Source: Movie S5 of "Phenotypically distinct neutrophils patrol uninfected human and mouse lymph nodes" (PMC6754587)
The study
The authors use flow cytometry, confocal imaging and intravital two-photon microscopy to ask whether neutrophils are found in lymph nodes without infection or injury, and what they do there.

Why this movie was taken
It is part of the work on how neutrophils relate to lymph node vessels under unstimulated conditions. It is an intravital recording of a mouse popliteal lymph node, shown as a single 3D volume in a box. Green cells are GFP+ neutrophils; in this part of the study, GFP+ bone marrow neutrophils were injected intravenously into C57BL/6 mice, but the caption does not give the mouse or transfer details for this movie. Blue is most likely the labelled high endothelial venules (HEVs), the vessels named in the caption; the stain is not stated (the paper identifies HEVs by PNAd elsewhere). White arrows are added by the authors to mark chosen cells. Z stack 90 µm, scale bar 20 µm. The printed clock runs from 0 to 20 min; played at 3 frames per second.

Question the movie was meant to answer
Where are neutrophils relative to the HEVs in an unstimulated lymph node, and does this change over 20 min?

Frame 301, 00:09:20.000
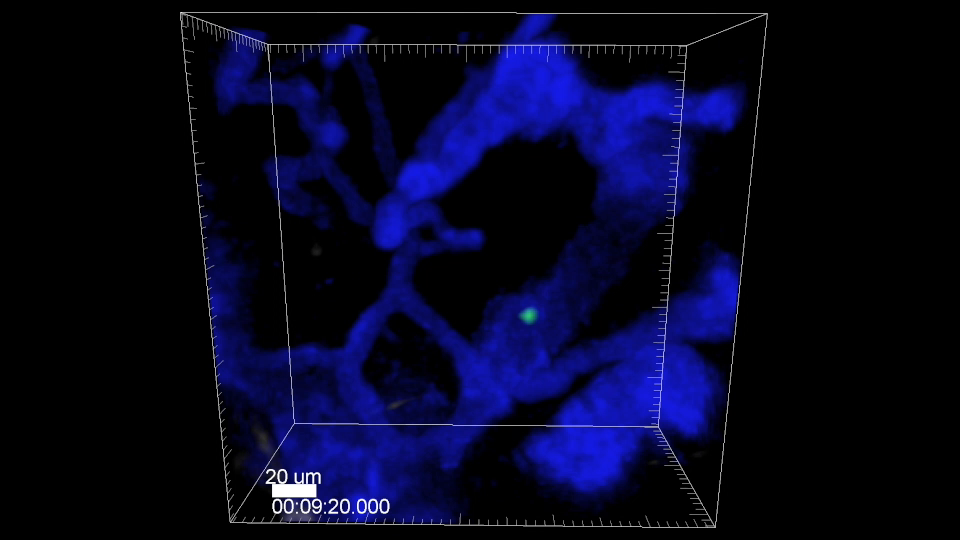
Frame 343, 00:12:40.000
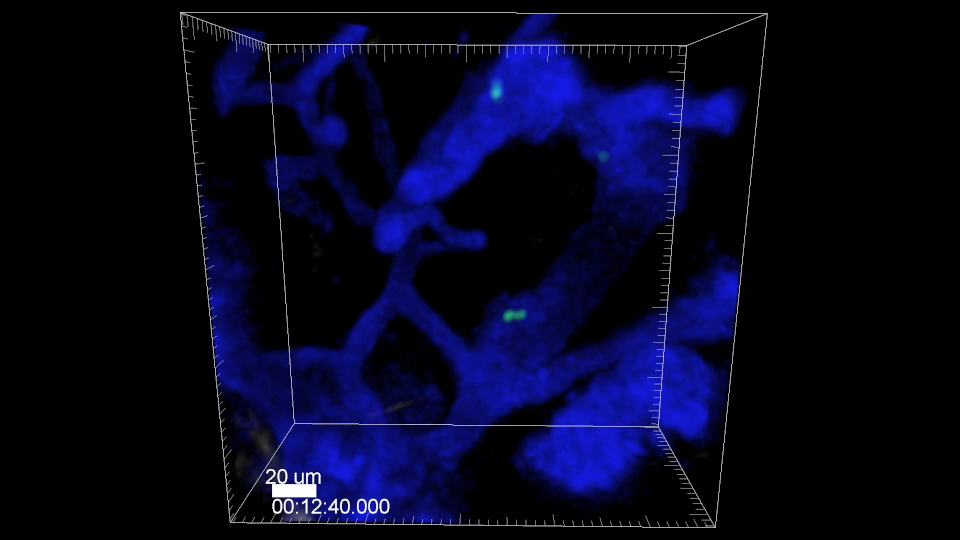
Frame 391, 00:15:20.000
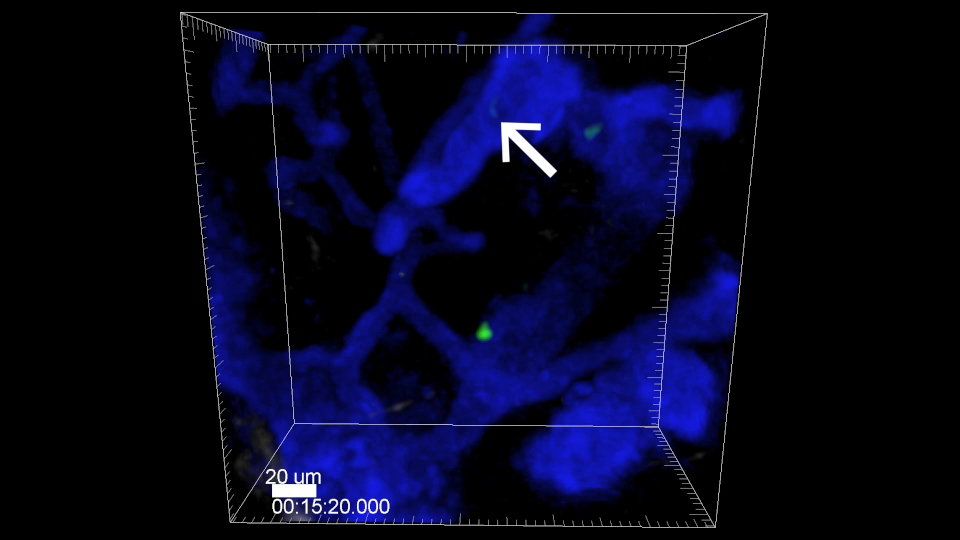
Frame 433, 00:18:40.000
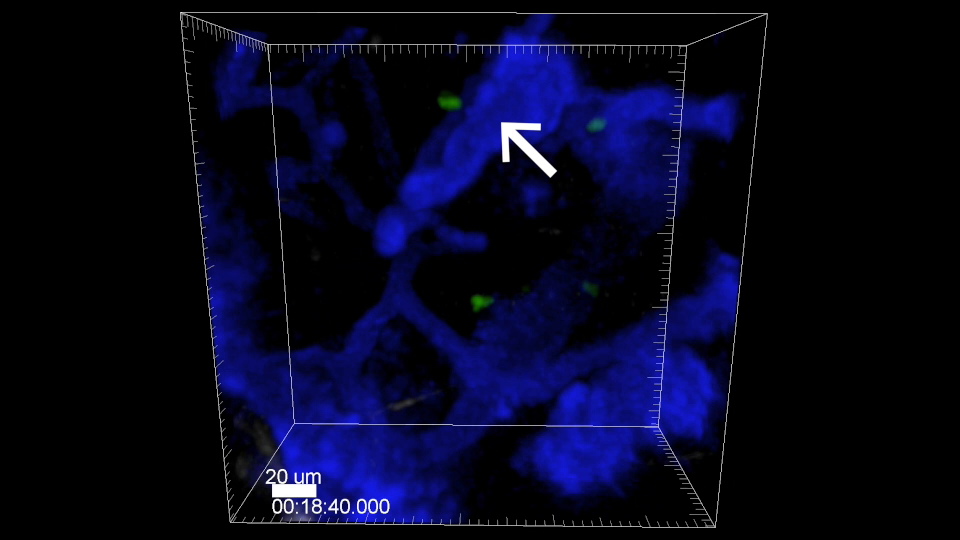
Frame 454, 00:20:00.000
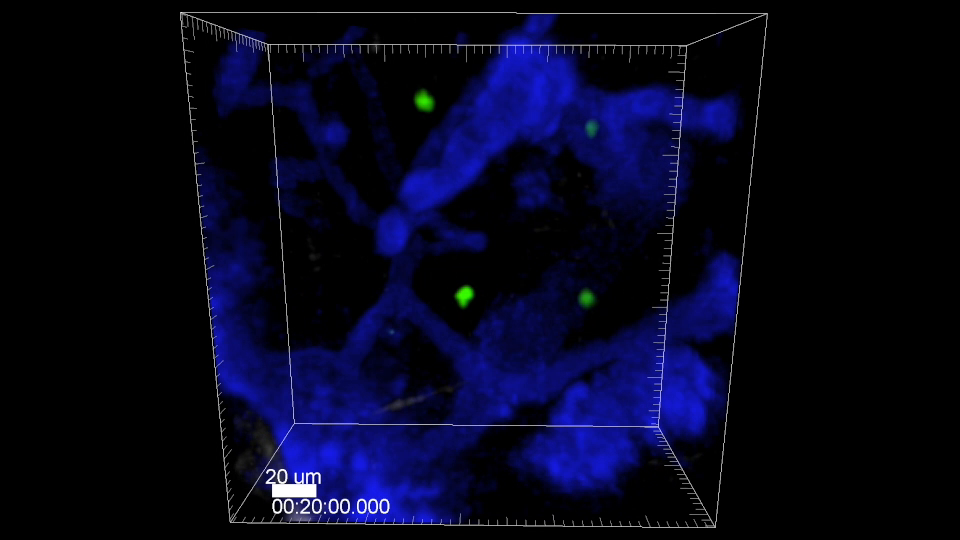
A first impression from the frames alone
GFP-to-tracer mixing suggests the original neutrophil left the blood space before it crossed the visible outline. Seen: while over tracer the cell carries a mixed GFP-plus-tracer signal, but by 13:20-15:20 it is nearly pure GFP although it still touches the labelled edge. At 18:00 its inner part looks mixed again and its outer part does not, and once clear it is pure GFP. The stationary neutrophil on the far venule stays mixed to the end. Inference: the cell may have moved into or under the endothelium minutes before the projected exit, and then crawled outside the lumen. Local tracer fading or a different viewing depth could give the same change.

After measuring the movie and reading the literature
Cell's colour change just follows thinning vessel dye
One white blood cell leaving a lymph node vessel turned from blue-green to green near the vessel edge mainly because less blood dye lies along the line of sight there, so its colour does not tell when it left the bloodstream.

What cannot be tested comes first: the movie is a rendered projection without optical sections or a vessel-wall label, so the moment a neutrophil crosses the endothelium is not visible. Leukocytes leaving a high endothelial venule cross the endothelium, may crawl beneath it, then enter the tissue. The first reader proposed that one cell's change from blue-green to green, minutes before it cleared the vessel outline, marks the first step.

The colour change is real, but later than stated. There are 31 stacks at 40 s, with an i.v. blood tracer, Qtracker, in blue. The blue/green ratio is still about 0.8 at 14:40, falls to 0.46 at 15:20, wavers between 0.35 and 0.65 until 18:00 and is near zero once the cell is clear. The inner half is bluer at 18:00.

The blue largely belongs to the vessel along the same line of sight. Blue filled in from the surroundings matches blue inside the cell in all three tracked cells (r = 0.98, 0.84, 0.99) and, for the original cell, within the critical window (r = 0.94, n = 9). Expected tracer alone would take the ratio from 0.78 to 0.57 to 0.33 at 14:40-16:00; observed values are 0.79, 0.46, 0.35. At 15:20 the cell is within about 3 µm of the rim, where tracer was already equally weak before it arrived. Overall tracer loss adds to the change. The far cell stays mixed because tracer there stays strong. In Movie S2 the same rule holds in 518 detections (r = 0.97).

Some measurements do not fit perfectly. At 15:20 the cell is 14 units below expected. Before 12:40 it is slightly below in 17 of 19 time points, and in the window below in 1 of 9. Brighter cells have slightly less blue than expected (rho -0.31), so weak masking or tracer displacement is possible. S2 cells on dark ground carry about 20 unexplained blue units. The test is also less sensitive at the rim.

Thus the reader's own refutation criterion, a ratio that follows local tracer, is essentially met, and the cue is a projection effect. Subendothelial crawling is known for neutrophils in inflamed muscle (PMC6303217), and a perivascular step for lymphocytes in popliteal HEVs (PMC9715433). It stays possible here, as does luminal crawling. The paper reports exit and pictures another cell in Fig. 3D; I found no earlier-crossing claim in the text or SI read.

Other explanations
1. Early exit and subendothelial crawling as the cause of the colour change: about 5%. For: rim stay of about 2 min (15:20-17:20); -14 at 15:20; residual drift. Against: no sustained deficit (1 of 9 window points), reversal to +16 at 16:40 and 18:00. The biological event itself is neither shown nor excluded.

2. Tracer fading over time as main cause: about 5%; contributor likely. For: mean blue falls 77.5 to 52.3, and thresholded area in the venule window 9587 to 5165 px. Against: the 15:20 site does not fade beforehand.

3. GFP brightness: below 5% for the 15:20 step, contributor. For: green rises 108 to 129-130 at 14:40-16:00 and doubles after exit. Against: blue halves (85 to 45) at the same time.

4. Display bleed of GFP into blue: below 5% in the main movie (blue 1-3 in clear cells). S2 cells on dark ground do carry about 20 extra units.

5. Tracer carried in or by the cell at 18:00: below 5%. For: +16. Against: gone at 18:40, and tracer bumps at the edge then.

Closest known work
PMC9715433 (opened, passages read), nearest: intravital popliteal node with endothelial and FRC labels; lymphocytes cross the endothelium (T 1.5, B 3.0 min), crawl in a perivascular channel, then cross FRCs. Same: the route proposed here, in HEVs. Differs: lymphocytes, labelled walls, sections.

PMC6303217 (opened, passages read): neutrophil subendothelial crawling in TNF-inflamed cremaster. Same cell and step; inflamed muscle, labelled junctions.

PMC4785224 (opened, passages read): neutrophils cross inflamed omental HEVs, faster than ordinary venules. Differs: inflamed omentum.

PMC6754587 (source, opened, passages read): exit from Qtracker vessels; no early-exit claim found.

Left as new: nothing demonstrated; a perivascular step for neutrophils in unstimulated node HEVs would be new relative to these four.

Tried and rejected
- Raw blue/green ratio as a compartment measure: rejected; it follows local tracer and GFP brightness.
- Sensitivity: a synthetic 40% blue loss moves the residual by 33-46 units at 10:00-14:40, only 24 at 15:20 and 16:40. It is weaker at the rim, and a cell outside the lumen need not lose blue in a projection, so a flat residual does not prove the cell was still inside.
- Receding outline: overall tracer falls, but not at the 15:20 site beforehand.
- Drift: about 8 px in y between 8:00 and 14:00, then stable.
- Checkerboard in blue inside cells: display/compression texture, not interpreted.
- Upper cell at 12:40 (+29) may be another passing cell; it is among its 9 points.
- Limit: one original cell, compressed rendered video.

